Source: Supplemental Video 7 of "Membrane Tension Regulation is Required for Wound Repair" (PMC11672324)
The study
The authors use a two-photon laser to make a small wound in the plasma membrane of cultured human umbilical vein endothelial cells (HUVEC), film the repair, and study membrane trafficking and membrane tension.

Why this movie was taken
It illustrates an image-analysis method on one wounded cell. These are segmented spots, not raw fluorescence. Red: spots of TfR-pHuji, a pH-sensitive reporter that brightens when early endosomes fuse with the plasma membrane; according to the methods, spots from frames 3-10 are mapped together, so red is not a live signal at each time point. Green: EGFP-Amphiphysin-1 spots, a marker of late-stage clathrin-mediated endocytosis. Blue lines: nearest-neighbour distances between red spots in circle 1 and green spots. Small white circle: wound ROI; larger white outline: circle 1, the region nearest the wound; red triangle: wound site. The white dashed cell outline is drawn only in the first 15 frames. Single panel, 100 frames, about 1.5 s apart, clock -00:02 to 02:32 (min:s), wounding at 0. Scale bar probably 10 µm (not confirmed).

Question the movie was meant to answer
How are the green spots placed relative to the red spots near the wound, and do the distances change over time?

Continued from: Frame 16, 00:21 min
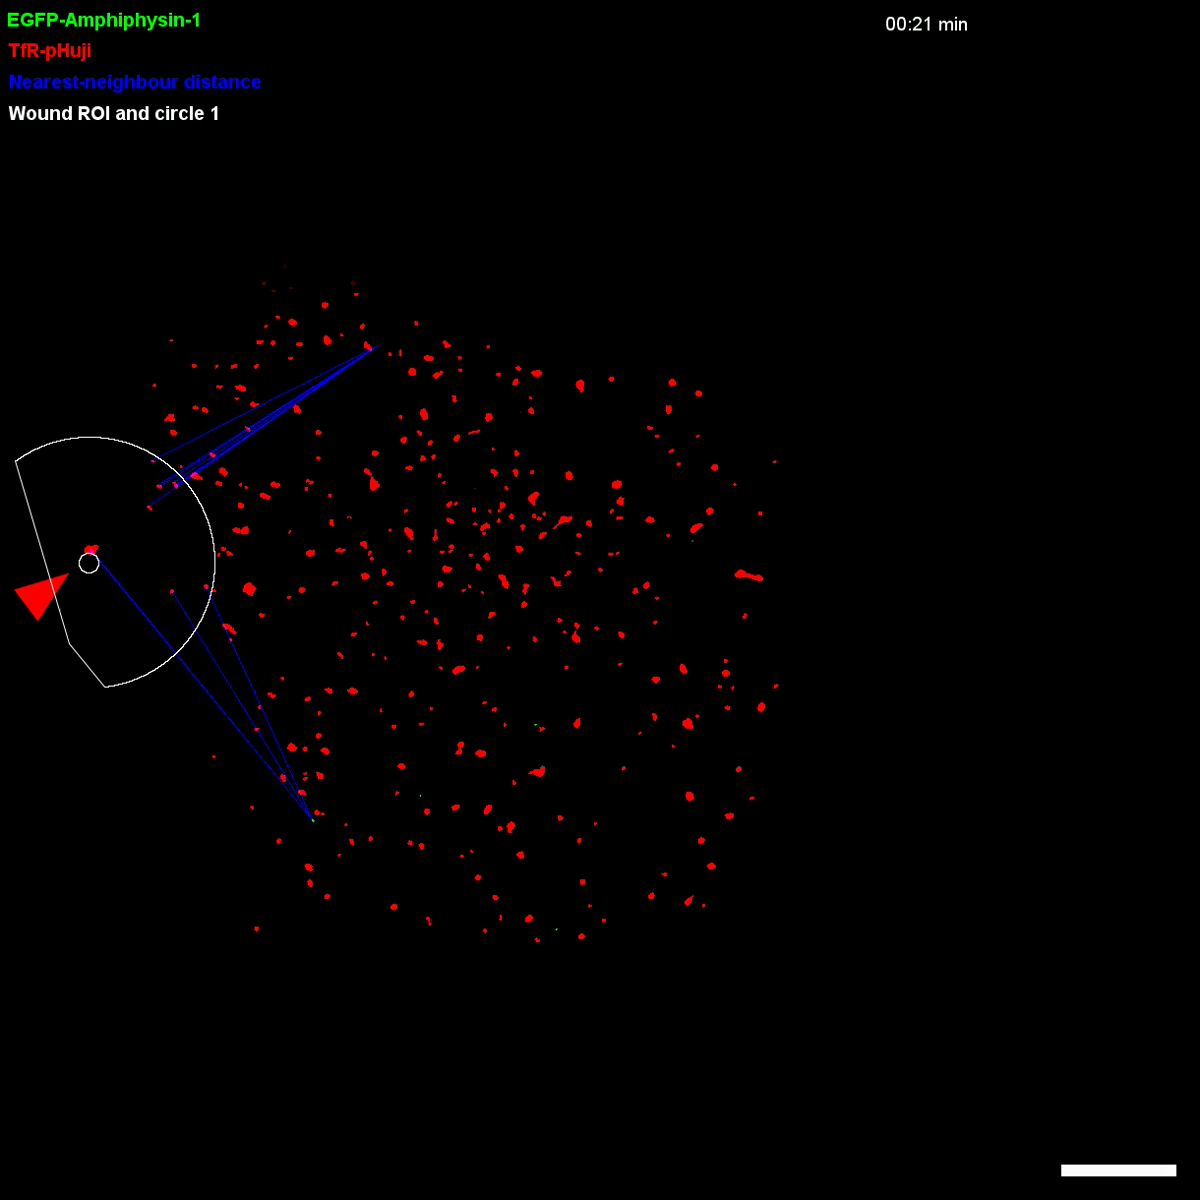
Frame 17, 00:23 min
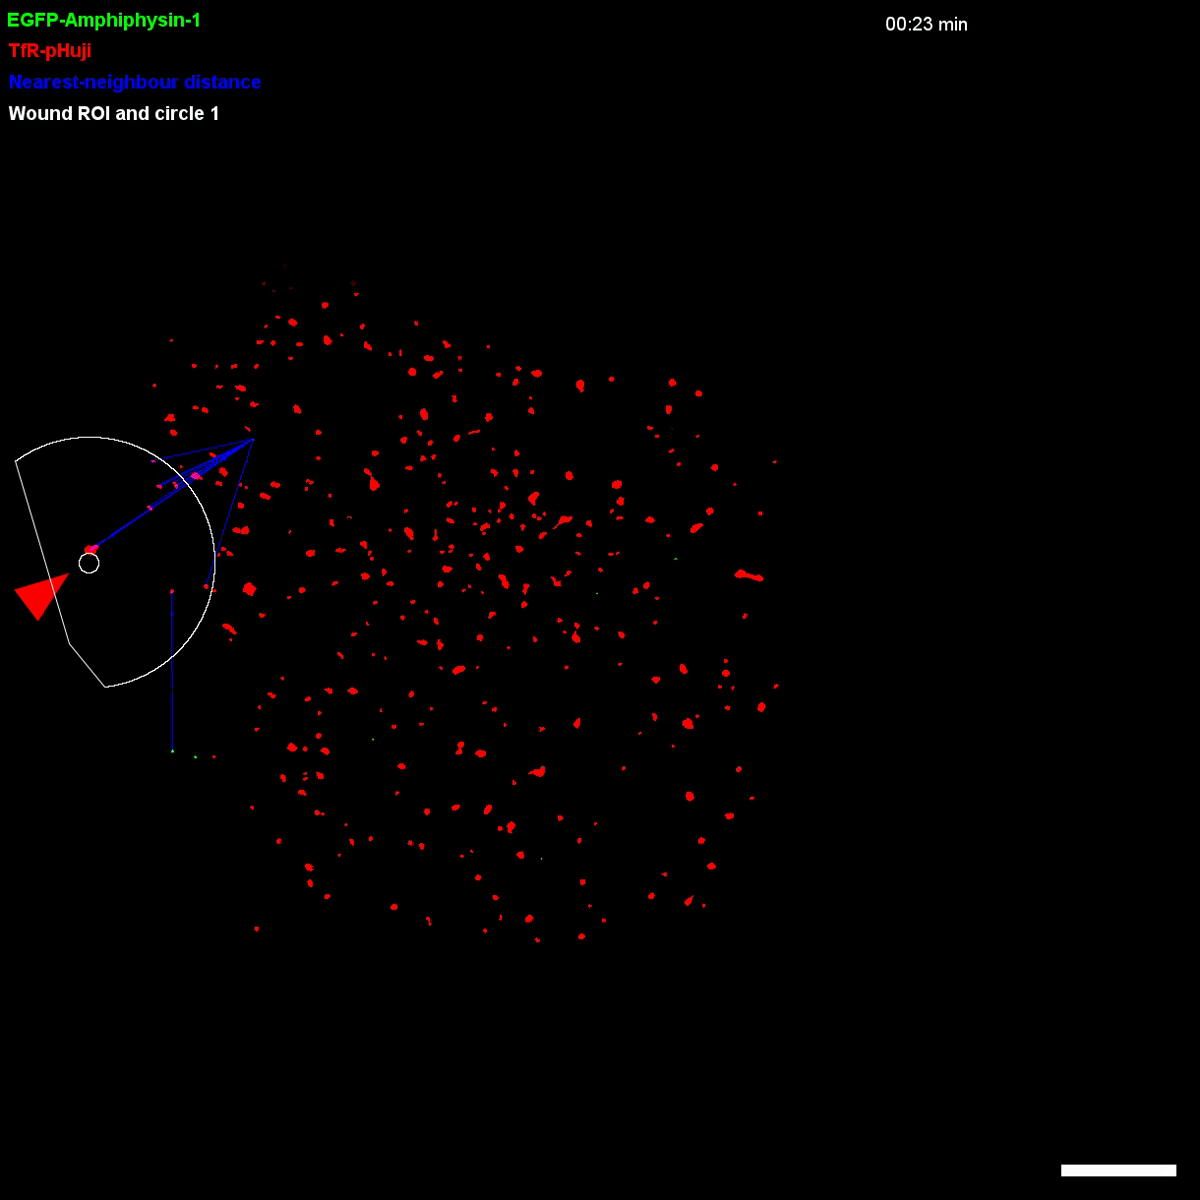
The wounded endothelial cell has regained late-stage endocytic sites around the injury, but still has none in circle 1. Three of the seven or so amphiphysin-1 spots now detected lie 1.6 to 1.8 circle radii from the wound: one faint spot on one flank and a pair about 2 µm apart on the other. The TfR-pHuji sites divide between the faint spot and one member of the pair, so all the distances shorten. For the cluster beside the wound, the gap falls from about 2.7 to 1.6 radii.

That undoes the lengthening at 21 seconds, so the absence then looks like chance loss and gives no support to a tension-stalled phase. The pair could be two neighbouring pits reaching the neck stage together, perhaps in a patch of membrane that favours coated pits, but one frame cannot distinguish this from chance. With no rise in the total count, wound-driven retrieval remains undetected.

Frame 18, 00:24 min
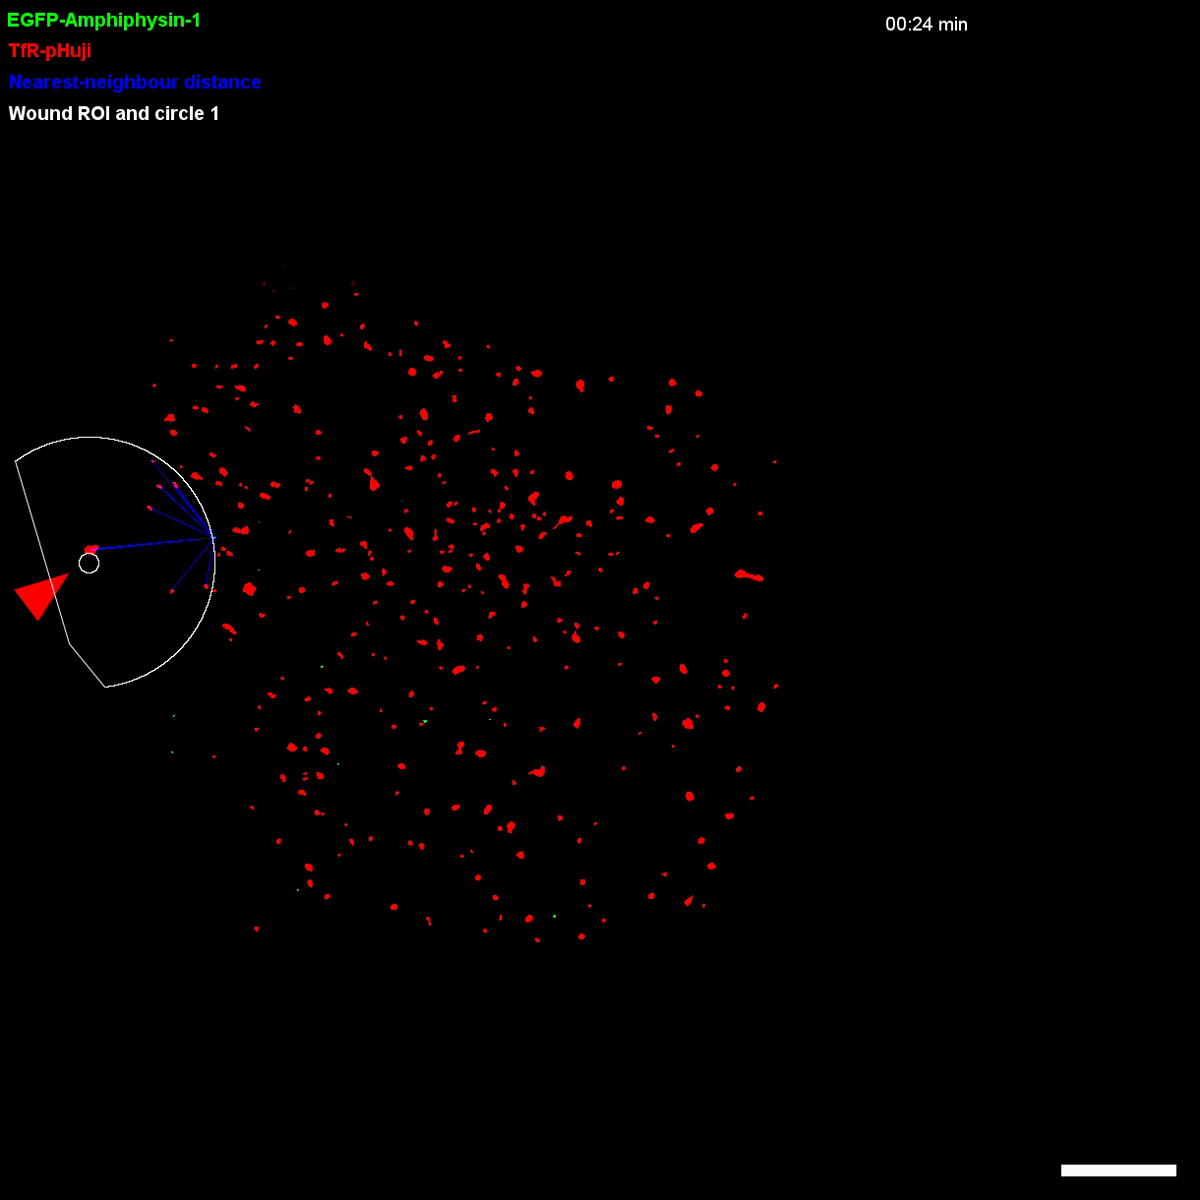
The endothelial cell now has a late-stage endocytic site at the edge of circle 1, and one site farther out has lasted into a second frame. All the TfR-pHuji sites in circle 1 pair with the amphiphysin-1 spot on its cell-body border, so the distances shorten, though only slightly for one site. For the cluster beside the wound, the gap falls from about 1.6 to 1.0 circle radii, a level already reached briefly at 18 seconds.

One member of the 23-second pair is still in place, about 1.65 radii from the wound, as expected of a real pit neck held for more than 1.5 s. Its partner is gone, and a new spot lies about 3 µm away, so this membrane patch may favour pits.

About a dozen spots are detected, including roughly five within 1.7 radii of the wound. That might be early recruitment as pits mature, but the total only matches earlier peaks, so it needs to persist.

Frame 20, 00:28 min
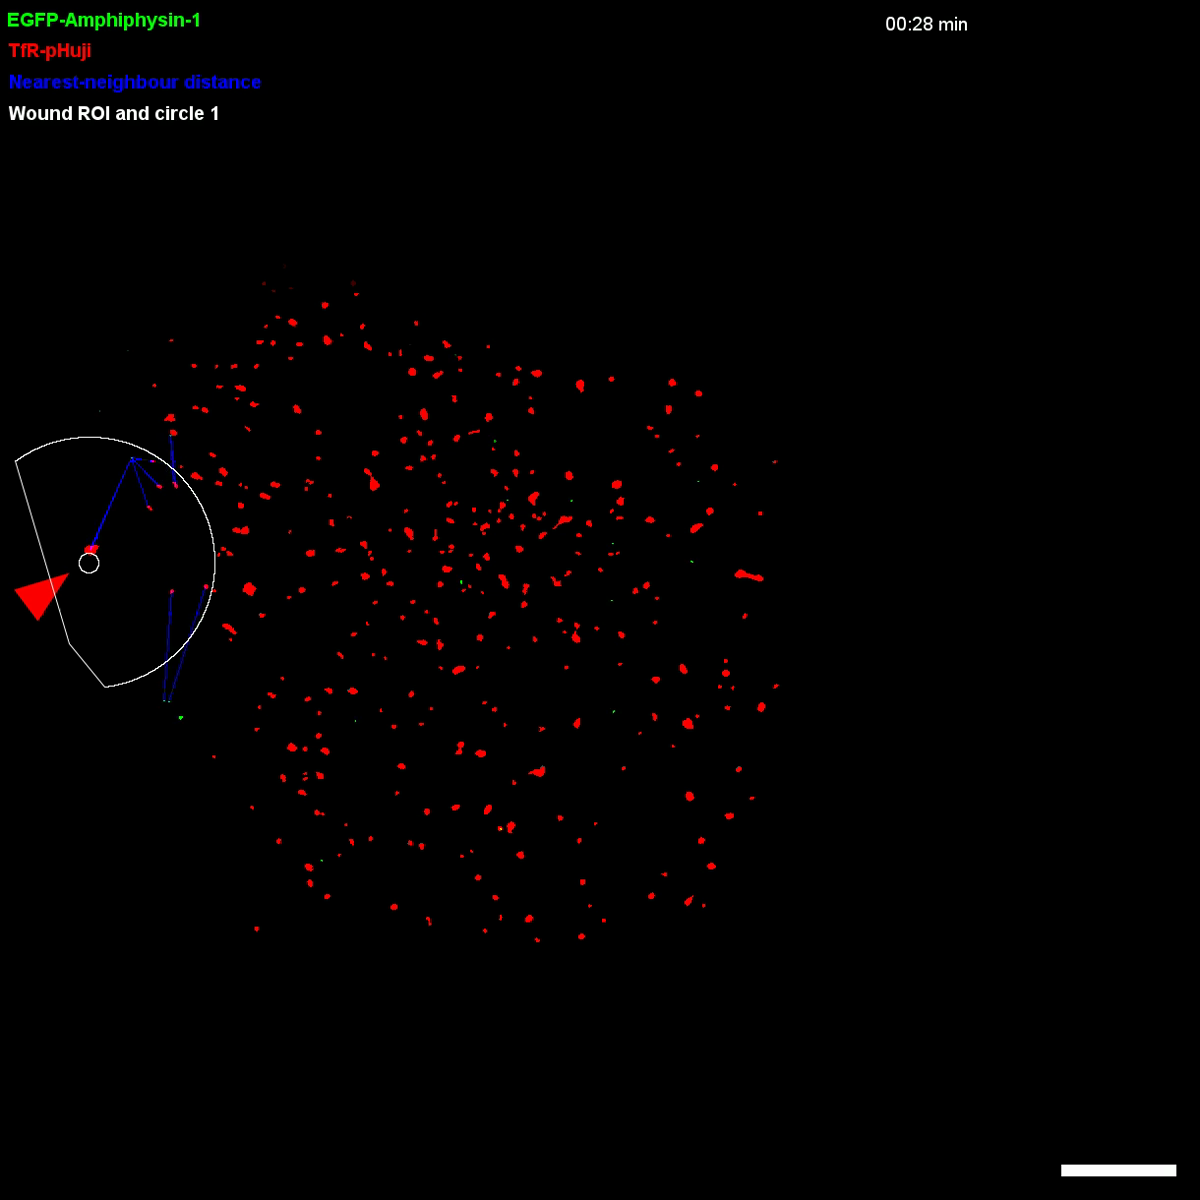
The wounded endothelial cell now shows its highest count of late-stage endocytic sites so far, roughly 18, some of them around the injury. About six amphiphysin-1 spots lie within 1.5 circle radii of the wound, one inside circle 1 and the rest just outside on its flanks. The site on the circle's border was gone by 26 seconds, and so was the spot that had lasted two frames. The gap for the cluster beside the wound therefore rose from 1.0 to about 1.35 radii before falling to 0.8. Two TfR-pHuji sites toward the cell body have instead become farther from a partner.

Nearly 30 seconds is long enough for some pits started by the injury to reach the neck stage, so this could be early retrieval. But spots also appeared far away, so any rise is not confined to the wound. One flank patch shows three close spots, one within 1 µm of a 24-second site, hinting at repeated pit formation there. The rise is only one frame old.

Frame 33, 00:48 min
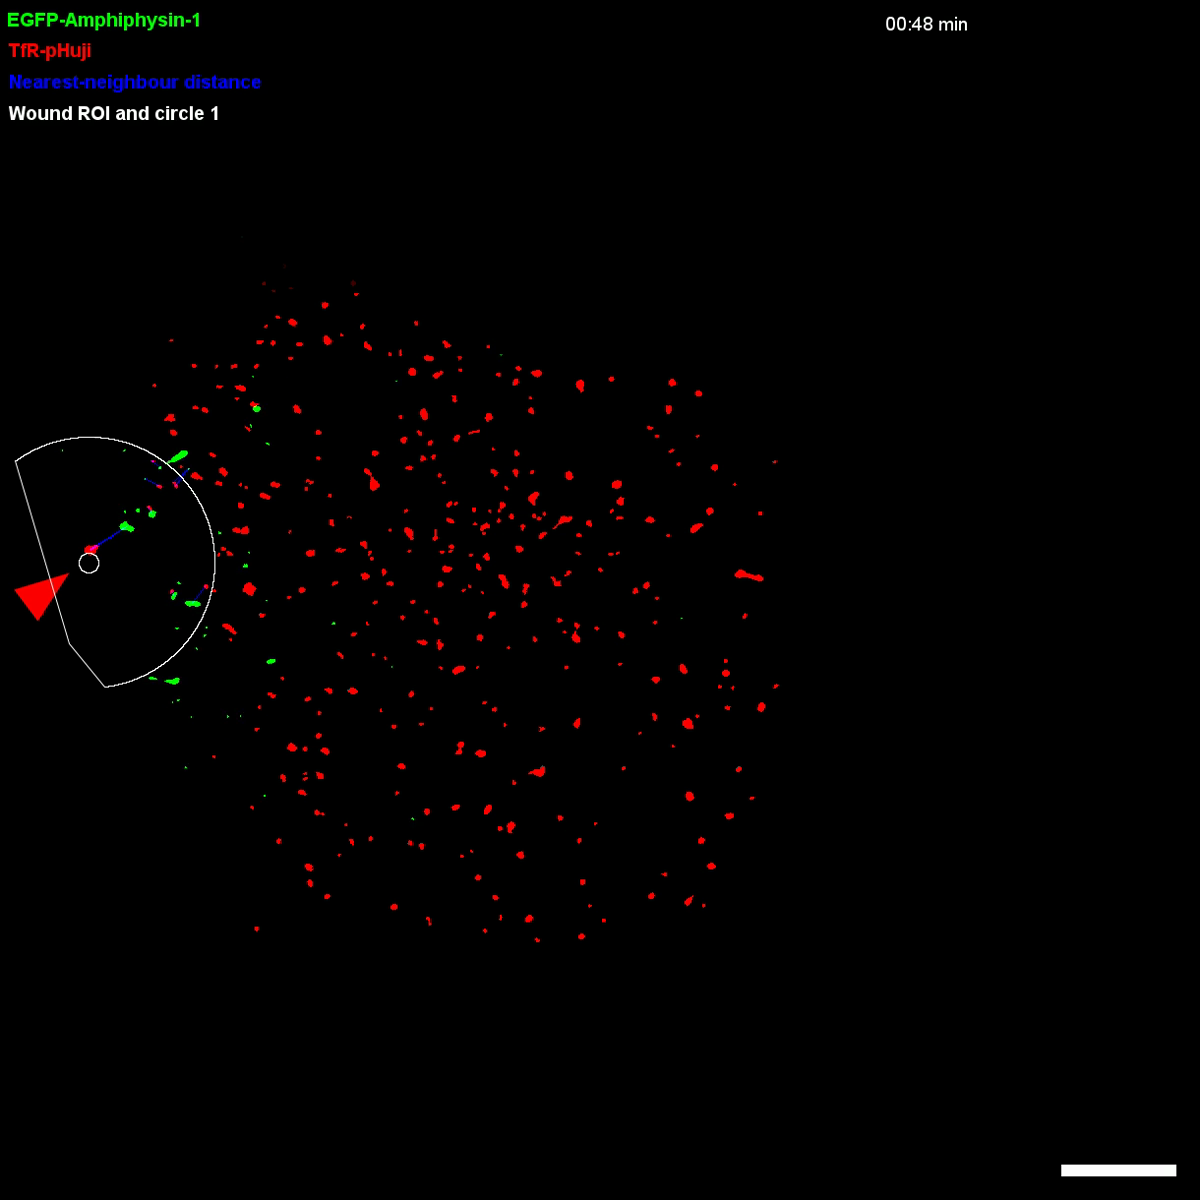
The wounded endothelial cell is now building up late-stage endocytosis around the injury, the first sustained response, and it begins outside circle 1 before spreading toward the wound. By 34-36 s amphiphysin-1 assemblies on one flank and just beyond the circle held about 2 µm² of detected area, against less than 0.6 µm² inside. Sites had entered circle 1 from about 31 s, larger assemblies formed there from about 37 s, and inside matched outside by 42-46 s. Several persisted or regrew in place to 48 s. The deep cell body holds only a few faint spots, so the rise is local, unlike the scattered one at 28 seconds.

The delay fits pits started or hastened by the injury reaching the neck stage, perhaps helped by calcium or by tension lowered after endosomes added membrane. HUVEC usually reseal within about 30 s (PMC10161044), so this is probably retrieval after resealing rather than part of it. The late start at the wound could mean that membrane there must first recover or re-advance; that is a guess. Some assemblies exceed 1 µm, too large for one pit, so they may be pit clusters or amphiphysin-coated tubules.

Distances in circle 1 shorten generally: the cluster beside the wound goes from 0.8 to about 0.3 radii, and several other sites have partners within 1-2 µm. Most spots lie beside fusion sites rather than on them, consistent with retrieval nearby, but higher local density alone would also shorten distances.

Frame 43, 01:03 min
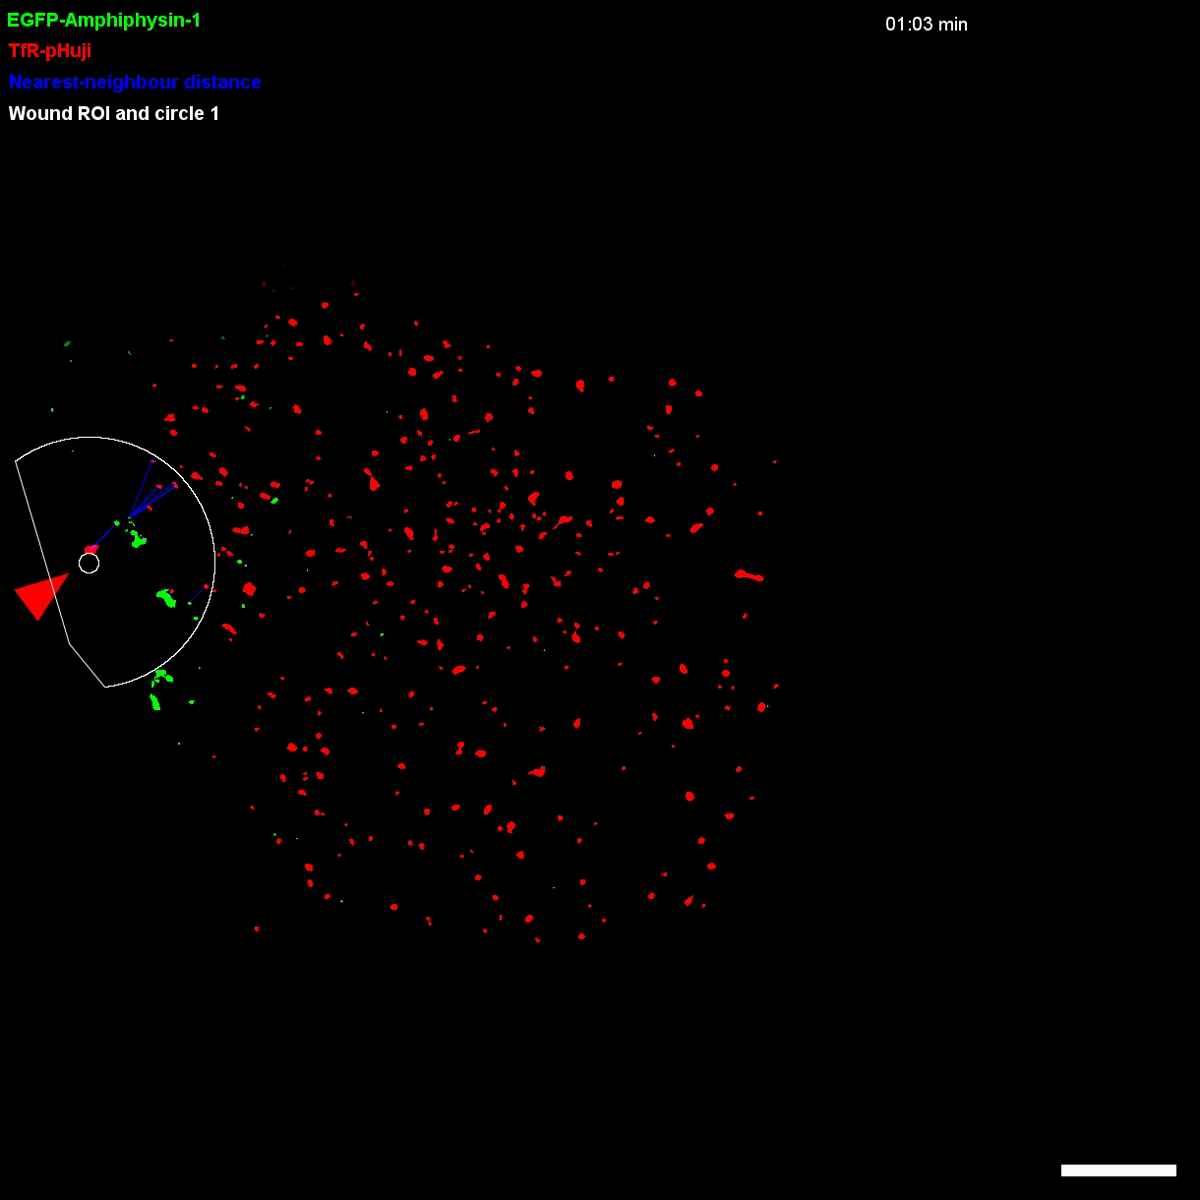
The wounded endothelial cell is concentrating late-stage endocytosis into a few lasting hotspots rather than spreading it around the wound. Amphiphysin-1 persisted or regrew in three patches: two inside circle 1, one on the flank just outside. They shrank and regrew over seconds, then became large again by 63 seconds. This suggests repeated recruitment, perhaps as successive pits in a cluster reach the neck stage, or amphiphysin-1 coating longer-lived tubules. Scission itself is not visible. The cell body still has only scattered faint spots.

In one patch, an assembly farther from the wound faded while its neighbour nearer the wound grew, so activity shifted inward without clear movement of a structure.

The cluster beside the wound stays about 0.3 radii from its partner. However, after the large assembly at circle 1's border disappeared, several TfR-pHuji sites there became farther from a partner, some at about 5 µm. Retrieval is therefore sustained near the wound, but does not track every fusion site.

